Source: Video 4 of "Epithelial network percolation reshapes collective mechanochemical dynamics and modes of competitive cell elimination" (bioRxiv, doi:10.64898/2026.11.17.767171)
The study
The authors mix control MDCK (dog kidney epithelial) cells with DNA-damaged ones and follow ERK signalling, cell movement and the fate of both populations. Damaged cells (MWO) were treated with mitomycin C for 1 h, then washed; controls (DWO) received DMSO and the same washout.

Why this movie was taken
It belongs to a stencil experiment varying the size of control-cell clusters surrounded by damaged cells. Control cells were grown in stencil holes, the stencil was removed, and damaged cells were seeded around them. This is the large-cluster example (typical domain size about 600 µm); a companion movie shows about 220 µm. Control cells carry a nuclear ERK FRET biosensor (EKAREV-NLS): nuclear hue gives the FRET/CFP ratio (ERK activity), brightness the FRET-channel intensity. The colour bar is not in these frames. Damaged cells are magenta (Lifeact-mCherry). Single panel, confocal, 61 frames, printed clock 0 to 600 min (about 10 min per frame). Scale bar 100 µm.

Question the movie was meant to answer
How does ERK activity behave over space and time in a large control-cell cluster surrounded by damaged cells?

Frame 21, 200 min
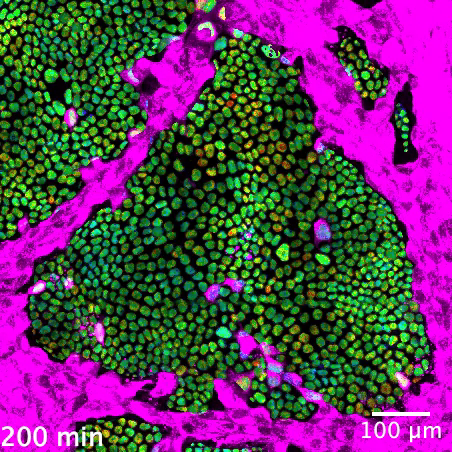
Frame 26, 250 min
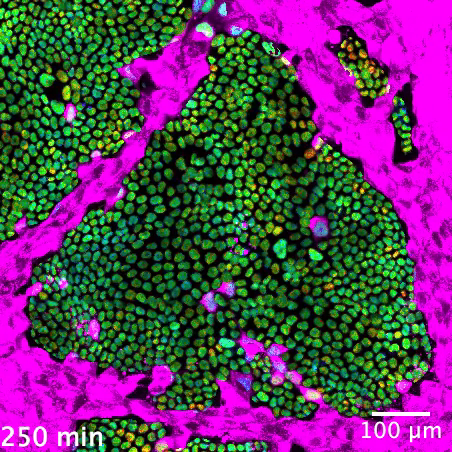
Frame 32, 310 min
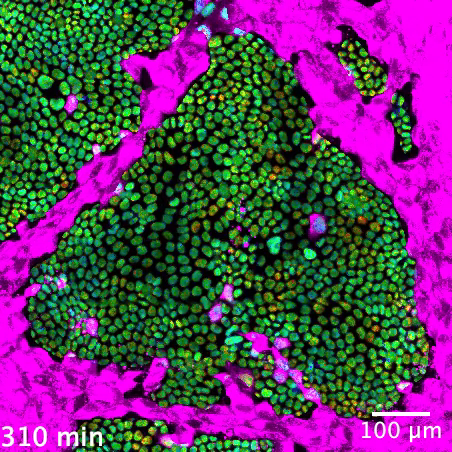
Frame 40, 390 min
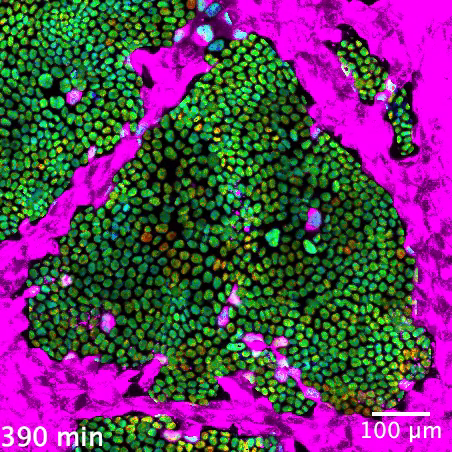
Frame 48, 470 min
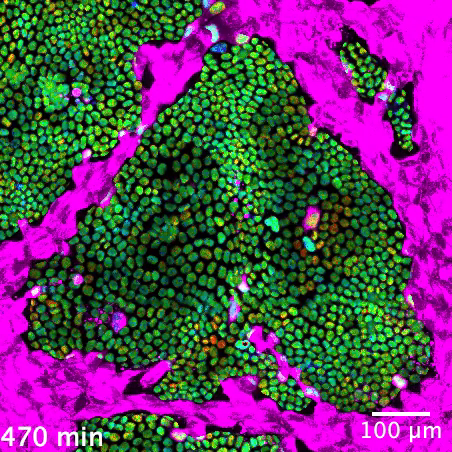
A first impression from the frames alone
A group inside the damaged strip may have repeated ERK pulses about every 70-90 min. Frames: from about 170-200 min a weakly labelled patch exposes several large nuclei with sensor-like signal. One or more shift from low to clearly higher ratio around 200, 270, 360-370 and 440 min, with low readings between. The intervals resemble those of control cells and the upper island. The background places the biosensor in control cells, so a readable signal here is unexplained. The cells may be damaged cells that carry the sensor, control cells under or inside the strip, or cells with bleed-through. Inference: if they are damaged, mitomycin-treated cells keep a working excitable ERK circuit and the strip could relay signals between domains.

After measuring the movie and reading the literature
Some damaged cells keep pulsing ERK activity
Four large nuclei at the edge of a strip of mitomycin-damaged kidney cells, three of them clearly carrying the damaged-cell label, switch ERK signalling on and off three or four times in ten hours, and some damaged cells in two other movies of the paper do so too.

The first reader saw large nuclei inside the damaged strip switch between low and high FRET ratio. That is in the pixels: near 270, 370 and 440 min 4 of 4 nuclei rise, near 200 min 2 of 4. Intervals are about 70, 100 and 70 min, with weak autocorrelation peaks (0.11-0.48), so the pulses are repeated, not shown to be periodic. Two limits: hue SD of A and C lies within the control range, and C's track correlates with magenta (0.47) and may mix two nuclei.

The readable sensor is less odd than it seemed. Three nuclei are clearly magenta-labelled, and crescents complete half-magenta nuclei. Methods take FRET-channel images of the Lifeact-mCherry line, and magenta cells in Video 1 show sensor nuclei. Strong magenta probably hides the rest (inference). E is weakly labelled, so its identity is open.

Fluctuating ratio in damaged cells is not confined to this patch. One isolated magenta cell is above midpoint in 13 of 61 frames. In Video 1 about 3 of 5, 10 of 23 and 29 of 89 magenta tracks in the 50:1, 10:1 and 1:1 panels have hue SD above 17; in damaged-only Video 2 about 39% of 433 do. There, two halves of one nucleus agree (r 0.85) while the population mean barely moves. But damaged solo cells fluctuate less than control solo cells (39% against 61%; rises 0.255 against 0.468 per cell-hour), as Fig 1G of the paper also shows. So the movie qualifies "uniformly low", which rests on a mean, and does not contradict the paper's variability plot. No MEK-inhibited movie exists to set a noise floor; Fig S1B shows only that the ratio falls under the inhibitor.

Synchrony is the newer and weaker part. Mean pairwise r is 0.40 and none of 3000 shifts reached it, against mean 0.13 for control pairs 12-25 px apart and 0.08 for damaged solo pairs 20-35 px apart. Yet 2 of 6 pairs show no correlation, nucleus D does not fit, and single control pairs often reach 0.6. It is one group, chosen by eye. Touching controls may drive it (r 0.58, zero lag); relay between domains is not shown.

Stochastic ERK in DNA-damaged EKAREV cells is published (PMC7029415). This is a new case of a known kind. Figs S2 and S3 remain unopened. Deciding test: raw-channel single-cell traces of mCherry-labelled damaged cells, alone and in strips, at 2 min, with and without MEK and EGFR inhibition.

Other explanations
(a) Control cells under or in the strip: about 10% for A-C, perhaps 35% for E. Half-magenta nuclei speak against it for A and B. Size alone does not decide: several non-magenta nuclei in the movie also measure 100-165 px.
(b) Bleed-through, focus or clipping making the colour flips: about 7%. Hue is unrelated to magenta in A, B, E, but C has r 0.47 and E tracks brightness (-0.49). Clipping/masking does make the crescent shapes.
(c) Chance synchrony, selected by eye: about 35-40%. 2 of 6 pairs show none; control pairs 5-12 px apart reach r 0.63 at the 95th percentile, 12-25 px 0.57, and solo MWO pairs 8-20 px 0.70. Single pairs here are therefore not exceptional; only the joint shift test is.
(d) Driven by touching controls: not excluded. r 0.58 at zero lag with neck controls.
(e) Field-wide event: unlikely; control median hue is flat and M1 is low at frame 28.

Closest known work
Nearest, opened: PMC7029415, MCF-7 EKAREV cells damaged by neocarzinostatin show stochastic single-cell ERK activity hidden in the mean. Same: ERK pulses persist after DNA damage. Left as new here: mitomycin-damaged MDCK in an epithelial competition assay, and possible near-synchrony in one group of four nuclei.
Opened in passages: PMC8548211, EGFR-ligand ERK waves in MDCK with an EKAREV-type sensor; no DNA damage in the passages read.
Not opened, abstracts only: PMC6220176, stochastic ERK pulses from protrusions; PMC4337632, radial ERK bursts in mouse skin; PMC10257726, pulsatile ERK in mouse ES cells.

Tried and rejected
Relay across the strip: lags of +/-4 frames against five control regions; adjacent neck r 0.58 at lag 0 with no lead, but a far region reaches 0.48 and -0.42, so relay is not shown. Order within the group: B often one frame before A and E (best lag r 0.52 and 0.64), too coarse at 10 min. Control-quartet null failed for lack of long tracks. Blob tracking of two further magenta cells gave 0 frames. Automatic nuclear tracking of M1 held only 11 points and had hue vs brightness r -0.91; the blob track replaced it, without a brightness check. First reader's group of five: nucleus D does not fit the group timing.

